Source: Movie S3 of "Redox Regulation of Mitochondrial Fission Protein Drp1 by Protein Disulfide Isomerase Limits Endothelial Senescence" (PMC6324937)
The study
The authors deplete PDIA1 with siRNA in cultured human umbilical vein endothelial cells (HUVECs) and test what this does to mitochondrial shape, fission, fusion and cell function.

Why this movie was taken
It is the control-siRNA (siCont) half of a live mitochondrial fusion assay; Movie S4 is the PDIA1 siRNA counterpart. HUVECs were infected with adenovirus carrying mitochondrially targeted photoactivatable GFP (mito-PA-GFP) and incubated with Mito-Tracker Red. Red marks mitochondria; green marks mito-PA-GFP after activation; overlap looks yellow. A small region (400 µm²) was photoactivated with a 405 nm laser, and the cell was imaged by confocal microscopy before and after (63× objective, 2× zoom). Activated GFP can pass into unactivated mitochondria when they fuse, so its position and brightness over time are the readout. Single merged panel. Frame interval and scale are not given; no clock is printed in the frames shown.

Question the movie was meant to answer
After local photoactivation, what happens to the position and intensity of the green signal within the mitochondria of a control cell?

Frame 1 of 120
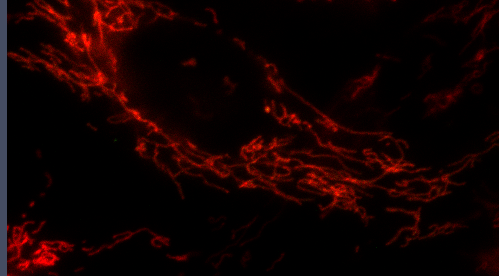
This control endothelial cell keeps its mitochondria as a largely tubular, branched network, and the reporter within them is not yet activated. Mito-Tracker Red, whose uptake generally depends on membrane potential, fills long threads, loops and denser clusters that skirt a large, mostly mitochondria-free oval, probably the nucleus, and extend along the cell. Separate short rods and fragments are also present, as expected where joining and division coexist.

From other work, mitofusins join outer membranes and OPA1 joins inner membranes, while Drp1 constricts and divides tubules. Full fusion mixes matrix contents, spreading proteins and metabolites between mitochondria. Mito-PA-GFP tests this: a 405 nm pulse will mark the matrix in one small region, and activated protein can then enter unmarked mitochondria only through matrix continuity. Spread within an already continuous tubule would be diffusion, transport would carry signal without sharing it, and fusion should dilute the donor as the recipient brightens.

The whole network of this cell gives only a very faint, fairly even mito-PA-GFP signal, about 7% of the displayed Mito-Tracker signal, apart from one brighter spot beside the nuclear region. Mitochondria at the field's edges give none despite similar Mito-Tracker, so they probably belong to neighbouring cells without the reporter, and the faint signal is unactivated reporter rather than spill-over from the dye. Overlapping threads in one optical plane cannot show which tubules already share a matrix.

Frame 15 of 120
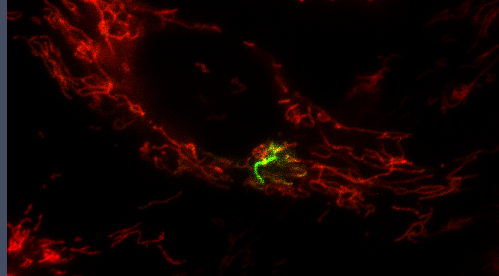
The 405 nm pulse has marked the matrix of a small group of mitochondria beside the nuclear region, and the network is already sharing out part of that label. Mito-PA-GFP lights up between frames 2 and 3, filling a hooked tubule and a knot of finer tubules. In the same step a thread on the nuclear flank outside this patch carries faint signal, which strengthens and then fades as the chain of mitochondria beneath the nucleus rises to roughly twice its starting level. Such early, long-range spread most likely reflects diffusion through matrix that was already continuous; in other cells, activated matrix label fills its compartment within about 2 s [PMC3981180].

The finer tubules then dim, while the clustered mitochondria on the nuclear side gain label. That fits matrix transfer through fusion, but activated tubules moving or overlapping there could look similar. The hooked tubule bends yet stays brightest, so it is probably a separate compartment that has shared little so far. Mito-Tracker in the hooked tubule stays about as strong as before the pulse, so the laser did not obviously depolarise or bleach it; it looks like reporter alone only because the activated signal is so strong.

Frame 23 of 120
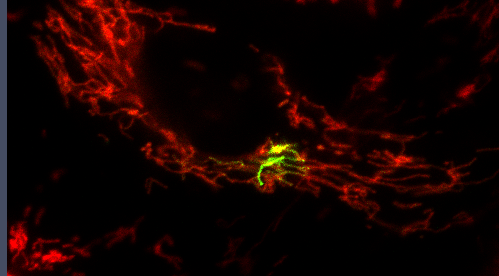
The network is still sharing the activated label only locally, and the hooked tubule remains the least mixed compartment. It keeps its shape and the strongest mito-PA-GFP signal relative to Mito-Tracker, as expected if it has exchanged little matrix. The cluster on its nuclear side shifts further toward balanced signal from both markers, gradually at first and more clearly by the end. Fusion with unactivated mitochondria could do this by diluting the activated matrix, but tighter packing or overlapping tubules remain alternatives, and no single joining event can be resolved.

The late brightening is probably not transfer in itself: Mito-Tracker also strengthens in distant mitochondria while those over the nucleus blur, pointing to a focal shift. The labelled flank thread becomes clear again, so its earlier fading was probably at least partly loss of focus. The chain beneath the nucleus keeps its dim label, at roughly one and a half to two times its starting level, whereas the long tubules on the opposite side of the patch stay at baseline. Matrix continuity in this control cell is therefore unequal, reaching toward the nucleus's underside more readily than outward.

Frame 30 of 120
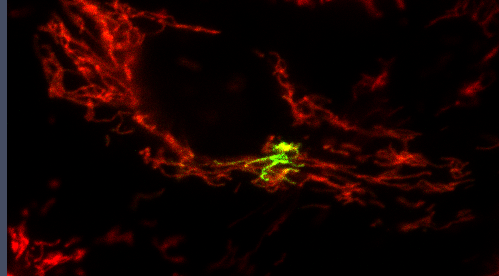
The activated mitochondria are now remodelling, and the hooked tubule no longer behaves as a stable, isolated compartment. Its curve breaks up early in the interval into a straighter upper stretch and a short curled piece below, which could be Drp1-type division, bending out of the optical plane, or separate tubules that had only looked like one. In the last step, a strongly mito-PA-GFP-positive process reaches from the patch toward the nuclear-flank thread, and that thread brightens as the two appear to meet. Fusion followed by matrix flow would fit, but so would a labelled tubule extending or sliding along the thread, or both coming into focus; the donor does not dim clearly enough to decide.

The mitochondria below the patch take on a more mixed signal, so sharing there is possible but unproven. Farther along the nucleus, tubules bend, loops open and a gap appears in the chain, showing an active network. The chain holds its dim label, strongest next to the patch, while the mitochondria across the nucleus stay close to their starting level.

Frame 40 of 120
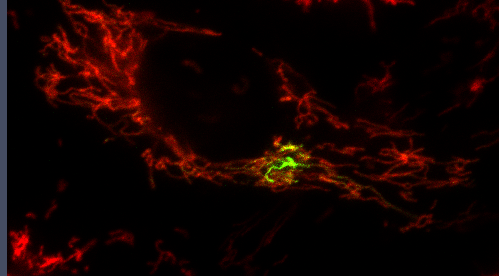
The network is now sharing label well beyond the activated patch. Midway through the interval, a long, thin tubule running away from the nuclear flank gains mito-PA-GFP along much of its length, more strongly near the patch than at its tip. Mitochondria around the patch also become more mixed, while the nuclear-side cluster loses some of its strong signal. Donor loss with recipient gain is what fusion and matrix mixing should produce. A focal shift sharpens mitochondria over the nucleus as the tubule first appears, but its label keeps climbing over the next few frames while sharpness holds steady, so real entry of matrix protein is more likely than mere unveiling. No joining event is resolved, and parallel tubules overlap near its base.

The hooked tubule again appears as one bright, continuous curve, making lasting division less likely than bending out of plane, though re-fusion is possible. The flank thread dims early, so its earlier brightening was no stable gain. On the far side of the nucleus, a zigzag tubule rounds into a loop, while most mitochondria there rise only slightly above their starting level.

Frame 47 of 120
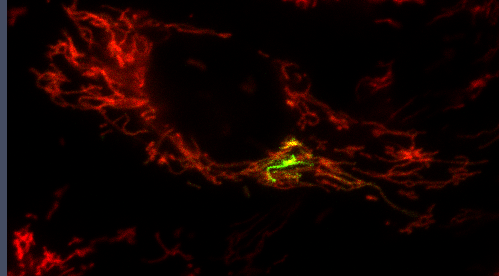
The network now holds its shared label rather than spreading it much farther. The long tubule leading away from the nuclear flank keeps its faint mito-PA-GFP throughout, even as it bends, so it is a lasting labelled compartment and not a flicker. Threads near its base look slightly more mixed, which fits slow matrix exchange, although parallel tubules overlap there. Within the patch, the nuclear-side cluster draws into a compact peak and ends with a more balanced signal, as mixing or closer packing would produce.

The hooked tubule straightens into a bar with a short downturned end but stays by far the brightest, so its matrix still appears largely unshared. The flank thread loses much of its faint label; mitochondria over the nucleus also blur, so a focal shift may contribute.

On the far side, the rounded loop reopens into a zigzag, so its earlier rounding was reversible bending, probably driven by cytoskeletal forces, rather than proof of fusion.

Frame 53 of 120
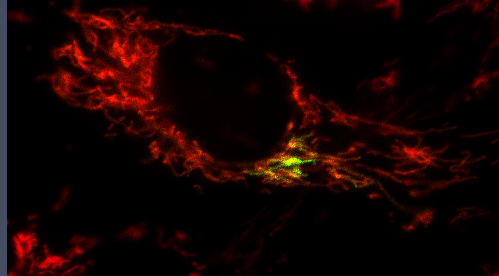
The hooked tubule is shrinking to a bright core, as though part of its matrix were being shared or the tubule broken up. It first curls back into a continuous S-shaped hook, then its lower arm fades, and by the end only a short, bright mito-PA-GFP core remains among finer, mixed-signal tubules. Late in the interval, labelled threads also extend along the nuclear flank, while the nuclear-side cluster loosens from its compact peak into several fine strands.

Shrinkage of the donor while its surroundings gain label is what fusion predicts, and this weakens the earlier reading that the hook stays unshared. Still, neighbouring mitochondria blur over the same steps, so the lower arm may have left the focal plane and the flank threads entered it; fission followed by dispersal is also possible.

The long tubule keeps only faint label. Across the nucleus, mitochondria rearrange their thin connecting threads and stay only slightly above their starting signal, so strong exchange remains regional.

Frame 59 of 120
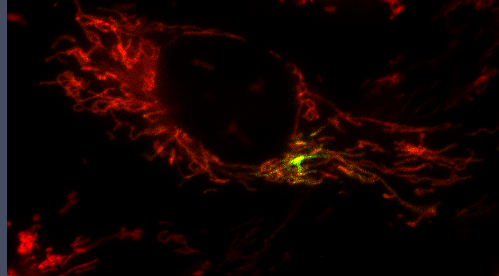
The activated matrix is now held in one strong remnant surrounded by evenly mixed tubules, so sharing continues locally but is incomplete. The core of the former hook sends out a thin, strongly mito-PA-GFP-positive arm away from the nucleus, which lengthens and then dims by the end while the core stays bright. The finer tubules around it settle into a more uniform mixed signal, as repeated fusion would produce.

A faintly labelled tubule above the core reaches toward the unlabelled tubules beyond, probably pulled along microtubules, but ends as a separated segment; fission or a dip out of focus could explain this. A thin Mito-Tracker thread spans from the upper chain to the patch along the nucleus, yet gains no visible label, so proximity alone does not mean matrix continuity. The long tubule keeps its faint label; its sharper Mito-Tracker signal is probably focal.

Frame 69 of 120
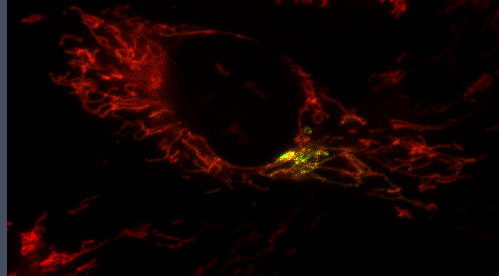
The activated matrix is now spread more evenly within the patch, as the compartment with the strongest mito-PA-GFP signal breaks its shape. The core first sends a bright arm toward the nucleus, opposite the earlier one. By mid-interval it splits into several bright pieces, and it ends as a compact nuclear-side body strong in both markers, beside a dimmer mesh of labelled tubules. Division followed by fusion with unactivated mitochondria would explain this, but pieces packing over unactivated tubules would look similar, and no joining event is resolved.

The strands above the core retract into a small labelled loop. A short, faintly mixed tubule appears farther out only at the end, so transport, fusion and refocusing all remain possible. The long tubule keeps its weak label while its tip cluster ends up separate, perhaps by fission. The chain beneath the nucleus still holds dim label at about twice its starting level; across the nucleus, tubules bend and extend with only about a third more signal than at the start, so strong exchange remains regional.

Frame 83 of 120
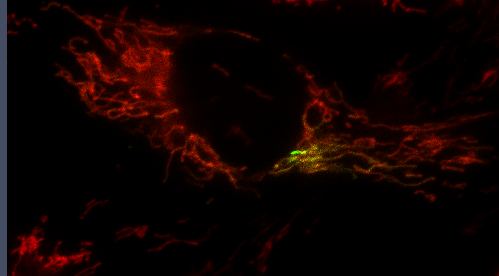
The patch now shares its matrix label across a fan of tubules, while one small donor stays distinct. Early on, the bright mesh quickly gives way to duller, mixed tubules, and evenly labelled strands then extend away from the nucleus; the outer part of this arm of the cell begins to gain label relative to Mito-Tracker. Continued fusion would dilute the donor and fill recipients this way, though the patch also blurs at the early step. The nuclear-side body resolves into a thin bar that persists, still dominated by mito-PA-GFP.

The small labelled loop offers a better fusion candidate: it compacts, reopens with a strand toward the patch, then meets the nuclear-flank tubule. That tubule gains faint label as the loop dims and keeps some while bowing into a ring, although contact without fusion remains possible.

The outlying labelled tubule extends, then shortens, and survives as a small mixed segment. The thread beneath the nucleus is interrupted, by fission or defocus, yet the mitochondria on its far side keep their dim label. Across the nucleus, signal stays low and only slightly above its starting level.

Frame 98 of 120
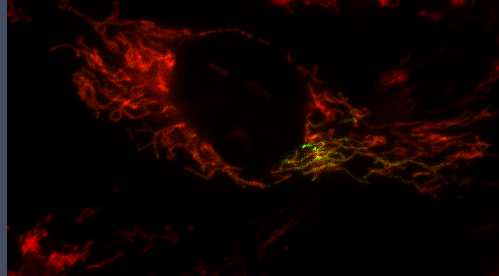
The control network is now filling the outer arm of the cell with activated matrix, while the most concentrated donor stays mostly intact. Long tubules leading away from the patch brighten steadily: their mito-PA-GFP relative to Mito-Tracker nearly doubles over this interval, and the absolute signal rises while Mito-Tracker does not. Diffusion along tubules joined by repeated fusion would do this, although labelled tubules also move outward. The mesh sends thin labelled arms away from the nucleus; two project outward and then retract or rejoin the strands, probably by motor-driven movement.

The mito-PA-GFP-rich bar shortens to a compact body, then stretches out again with similar brightness, so shape change alone does not release its matrix. It ends as a short bar beside new bright spots in the mesh, which could mean division or the start of sharing, but overlap is possible.

The flank ring opens into a hook and keeps only a faintly labelled lower arm, so its earlier gain was at best partial. A thin labelled tubule appears between ring and outlying mitochondria and persists, through extension, fusion or refocusing. The chain beneath the nucleus extends close to the patch and keeps its dim label, without a clear further jump.

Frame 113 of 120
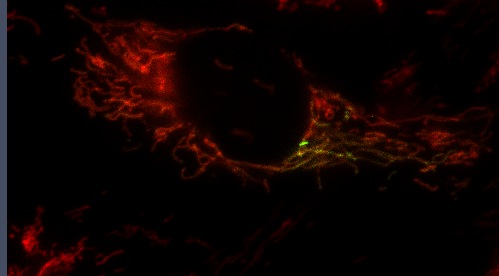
The control network now carries its activated matrix through long, evenly mixed tubules, yet one small donor still keeps its label. The outer arm reaches its strongest labelling midway and then levels off or dips. The bright spots in the mesh fade within the first few steps as the mesh draws out into parallel strands fanning from the nuclear edge; fusion with less labelled mitochondria, or simple unpacking, could do this. The mito-PA-GFP-rich bar stretches, looks beaded beside a second bright segment, then ends as a short, intense bar, so full mixing has not occurred.

On the flank, the labelled loop compacts to a spot, then reopens into small, dimmer pieces. A thread along the nuclear edge carries faint label by the end, perhaps by fusion, extension or refocusing. The neighbouring ring takes on only a little label despite its closeness.

Outward arms shorten, and small labelled segments lie isolated beyond them, suggesting fission, although defocus could hide connections. The chain beneath the nucleus now appears to reach the patch. It holds dim label at about twice its starting level, but the signal still falls steeply at the junction, so contact has not equalised the two matrices.

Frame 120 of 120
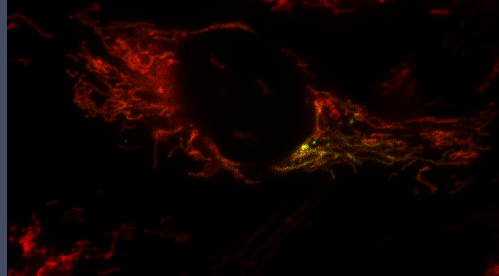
The last concentrated donor now appears to lose its separate identity, while the rest of the control network keeps a graded distribution of shared label. The mito-PA-GFP-rich bar tilts and stretches along the nuclear edge, then rapidly becomes a compact body strong in both markers, with a small spot beside it that is richer in mito-PA-GFP and dims and returns. Division followed by fusion with a less labelled mitochondrion would explain this, but a similar mixed body earlier resolved back into a bar, so overlap remains likely enough to leave full mixing unproven.

The chain beneath the nucleus parts from the patch at the same step and stays separate. It keeps its dim label after parting, without a clear change, so the contact itself added little that can be seen, although defocus could hide a link. The nuclear-edge thread shortens and packs together but still carries faint label.

Overall, the label has moved from a few intense tubules into a broad, dimmer, mixed fan, consistent with repeated fusion. It falls off with distance: strongest in the fan, dim in the chain beneath the nucleus, and lowest in mitochondria across the nucleus, which end only modestly above their starting signal. Matrix exchange was therefore uneven.

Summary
Endothelial mitochondria continually fuse, divide and move; full fusion joins matrices, so activated mito-PA-GFP can report sharing. At frame 1 this control cell has a branched tubular network with only a very faint, even reporter signal, absent from neighbouring cells. At frame 3 the label fills a few tubules beside the nuclear region, and its immediate appearance in a flank thread suggests pre-existing matrix continuity; the chain beneath the nucleus about doubles its signal by frame 12 and keeps it. Around frames 34–53, a long tubule leading away gains lasting label, strongest near the patch, and the brightest hooked tubule shrinks to a core. From about frame 69 to 106 the outer arm of the cell fills steadily, its mito-PA-GFP relative to Mito-Tracker rising about threefold, while one bar stays rich in label. At frame 120 the fan is broader and dimmer, with a compact body strong in both markers at the nuclear edge. Mitochondria across the nucleus rise only modestly. Repeated fusion probably drove much of the mixing, with diffusion, transport and unpacking contributing. Times are frame numbers because no clock or interval is given.

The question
The activated label spreads from a few intense tubules into a wider, dimmer population: the clearly labelled area about doubles between frames 3 and 120, while its brightest signal falls by more than half. The spread is graded, strongest in the fan and outer arm, dim beneath the nucleus, weakest across it. Frame 1 shows the baseline; frames 15 and 30 show concentrated label; frame 53 shows mixing and the labelled long tubule; frames 83 and 120 show the fan. The weak far-side rise is partly Mito-Tracker fading, and slow activation by imaging light could contribute, although the gradient favours some transfer. The movie answers the position and intensity question clearly, but shows only partly that fusion is the cause: no single joining event is resolved, and focal shifts, bleaching, overlap and movement also change the signal. In Movie S4 the mitochondria look more fragmented, labelled area grows by only about a third and distant mitochondria do not gain, but this is one cell each, and S4 loses focus after activation.

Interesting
First, one small compartment keeps a high concentration of label past frame 110 while its neighbours mix. It may be poorly able to fuse. Laser damage is less likely, because Mito-Tracker in the activated hook did not drop at the pulse; in other cells a similar pulse left TMRM, a potential dye, unchanged [PMC3981180]. Confidence is moderate for its persistence, low for the cause. TMRM imaging with varied 405 nm doses and an independent matrix marker would test this.

Second, label falls steeply where the chain beneath the nucleus touches the patch near frame 113, although the chain has held dim label since the first frames after activation. Visible contact and even apparent continuity may not allow free matrix exchange, as reported for juxtaposed mitochondria that look fused by confocal imaging [PMC3981180]. Confidence is moderate for the gradient, low for the contact, since depth could hide a gap; fast volumetric super-resolution imaging with outer-membrane and matrix markers could distinguish these cases.

Third, the nuclear region shifts toward the activated side by about a third of its width, and mitochondria behind it gather into a dense cluster. Neighbouring cells shift the same way but less, so part of this is common drift or tissue movement and part is nuclear or whole-cell movement that also reshapes the network and carries the patch along. Confidence is moderate for movement, low for mechanism. Nuclear and membrane labels, with microtubule or actomyosin perturbation, would test it.

